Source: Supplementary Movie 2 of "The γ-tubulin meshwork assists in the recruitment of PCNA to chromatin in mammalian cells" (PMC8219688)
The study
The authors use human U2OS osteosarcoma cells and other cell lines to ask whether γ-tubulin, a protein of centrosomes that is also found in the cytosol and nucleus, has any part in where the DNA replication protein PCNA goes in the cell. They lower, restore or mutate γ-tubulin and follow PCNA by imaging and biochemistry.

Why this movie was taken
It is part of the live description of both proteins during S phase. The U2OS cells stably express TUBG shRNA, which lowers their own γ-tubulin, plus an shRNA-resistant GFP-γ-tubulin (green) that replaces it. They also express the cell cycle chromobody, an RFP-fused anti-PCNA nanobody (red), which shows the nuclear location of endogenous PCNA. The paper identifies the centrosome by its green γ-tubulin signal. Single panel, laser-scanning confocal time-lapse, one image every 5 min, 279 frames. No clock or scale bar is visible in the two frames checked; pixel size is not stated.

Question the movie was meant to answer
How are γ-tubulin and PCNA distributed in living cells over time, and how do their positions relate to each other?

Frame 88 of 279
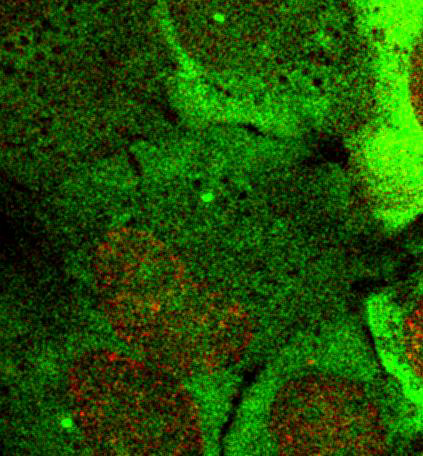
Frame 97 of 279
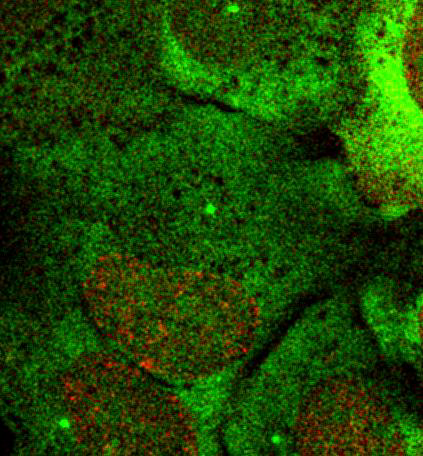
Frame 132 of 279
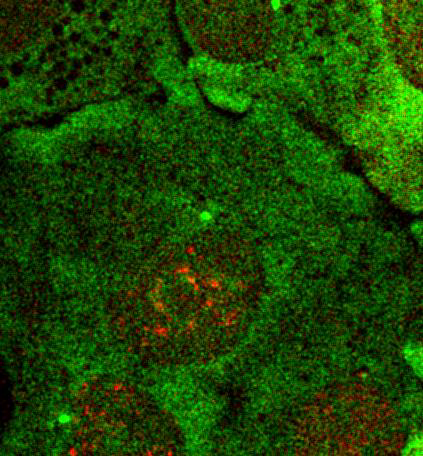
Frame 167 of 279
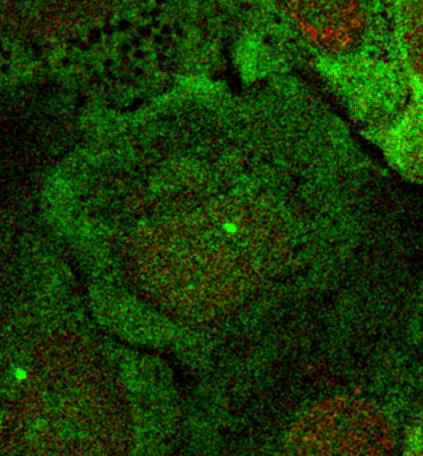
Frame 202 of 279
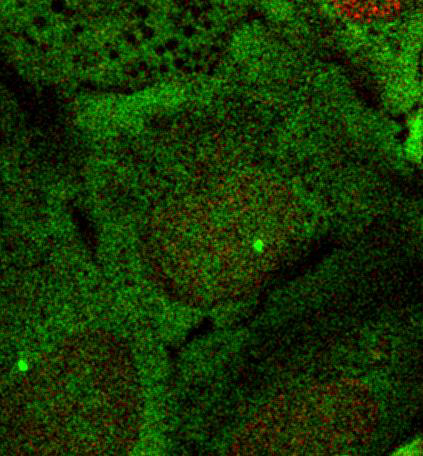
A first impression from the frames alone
GFP share of the PCNA foci appears to differ between the two nuclei, which simple bleed-through may not explain. Seen: at frames 136-143 the bright clustered foci in the central nucleus look mixed for GFP and chromobody, as does its last focus at frame 151. The lower-left foci at frames 151-159 are at least comparably bright in chromobody but look poorer in GFP. Known: crosstalk should give one constant GFP-to-chromobody slope for all foci. Inference: γ-tubulin may be enriched at some late-replication sites, or the central nucleus simply has more diffuse GFP around its foci. The notes found GFP rising with chromobody within foci, so the test is whether slopes differ between nuclei after background subtraction.

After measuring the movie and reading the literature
Greener replication spots mostly reflect surrounding green haze
In two neighbouring nuclei, late DNA replication spots look greener in one than in the other, and much of this comes from a brighter, broader green haze around the spots; whether the spots themselves carry slightly more gamma-tubulin could not be settled.

Late in S phase PCNA gathers into a few large clusters. The central nucleus does this at about frames 134-146 and the lower-left nucleus roughly ten frames later. The first reader saw the central clusters as more mixed with green and asked whether gamma-tubulin is enriched there or the nucleus merely has more diffuse GFP.

No chromobody-only control or raw data exist, and only two nuclei can be compared, so cause cannot be proved. One test also came out against equality. With a ring subtracted around each focus, green per red is 0.136-0.156 in the central nucleus and 0.093-0.095 in the lower-left nucleus at its own late stage. Simulated red-only spots give 0.003-0.024, so a green excess at or around foci in both nuclei is more than compression leak.

The shape of that excess matters. Stacked central foci sit on a green mound much wider than the red focus; lower-left foci have a narrower excess on a lower floor. Once the local trend is removed, stage-matched slopes agree, 0.118 and 0.120, difference -0.003 [-0.041, 0.039]. That measure responds to added focus-shaped green, and a simulated mound changes it little while raising the ring slope by 0.025-0.049, about the gap seen. Its absolute value means little, since it reads 0.036-0.081 with no green added. In unsaturated, brightness-matched foci (30 and 27 detections) the ring slopes overlap and the local slopes reverse order. In raw colour share, equal slopes reproduce 0.027 of the 0.046 gap.

So brighter, broader surrounding GFP is the likeliest account of the colour difference: the reader's diffuse alternative is supported, focus-specific enrichment is not shown. Some results do not help: near-minus-far green is alike in the two nuclei, and a broad gamma-tubulin structure centred on the clusters would mimic haze.

The authors already state that large PCNA complexes form around gamma-tubulin-rich nuclear bodies, citing this movie, and Fig. 5c maps colocalisation at the large cluster. In Fig. 7a, nucleoli under bright PCNA clusters stay dark in a Cas9-GFP channel, which by eye argues against strong bleed-through under those settings. The two-nucleus comparison is not in the passages I read. A later paper reports gamma-tubulin in centromere-defined volumes, which keeps the idea plausible but is not evidence here. None of the three other movies can repeat the comparison.

What remains new is a possible difference between two nuclei in the green surroundings of their late foci, which is weak and of low interest.

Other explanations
1. Site- or nucleus-specific gamma-tubulin enrichment at late foci (about 12%). For: ring slopes 0.136-0.156 versus 0.093-0.095, well above the simulated no-green ring reading of 0.003-0.024. Against: local slopes equal; brightness-matched intervals overlap and the two measures disagree on order; 2 nuclei only.

2. Compression leak alone (under 5% for the nuclear difference). For: half-resolution chroma; blue, which has no label, rises at foci. Against: simulated ring leak is too small. My first submission overstated this rival; calibration shows the floor of the local slope is present without recompression too.

3. Optical RFP bleed-through (about 5% as cause of the difference). A single constant slope would not give unequal ring slopes. In Fig. 7a, large CCC clusters lie over nucleoli that stay dark in a Cas9-GFP channel, which by eye argues against strong bleed-through; settings may differ and this was not measured.

4. Stage: green per red at foci rises late in S (a contributor, about 30%, not exclusive of the best explanation). For: lower-left ring slope 0.040 to 0.095. Against: local slope does not rise steadily (0.111, 0.080, 0.100, 0.113).

5. Red saturation: 22% of lower-left and 12% of central core pixels. It would raise the lower-left slope, so it could hide a true difference; dropping saturated foci gave overlapping intervals.

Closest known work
Nearest: PMC8219688 (source, opened). Same: large late CCC complexes at GFP-gamma-tubulin nuclear bodies, shown with colocalisation maps in apparently the same cell. Left as new: only the two-nucleus comparison per focus.

PMC13582872 (opened, passages): TUBG-GFP with PCNA-Chromobody-RFP; gamma-tubulin in centromere-defined volumes and satellite-rich chromatin, and in micronuclei rising with chromobody. Similar site-specific idea; the passages read do not compare late-S foci between nuclei.

PMC3447815 (opened, passages): PCNA chromobody; late S as a few very large foci. Same red pattern, no gamma-tubulin.

PMC4118101, PMC7690915: search abstracts only, not opened.

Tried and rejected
Rough-box slopes included peaks outside nuclei; replaced by nuclear masks, which run slightly wide; the lower-left nucleus is cut by the frame edge. Codec simulation in a check crashed after two settings; completed in a check. The local slope as an absolute measure of GFP was rejected: it reads 0.036-0.081 with no green added and 0.241 at non-foci. Near/far GFP did not discriminate. Late central foci after 148 are too few (n=7). Random nuclear positions give ring dG of -1.5 to 0.8, so the ring excess at foci is not a random-position effect.

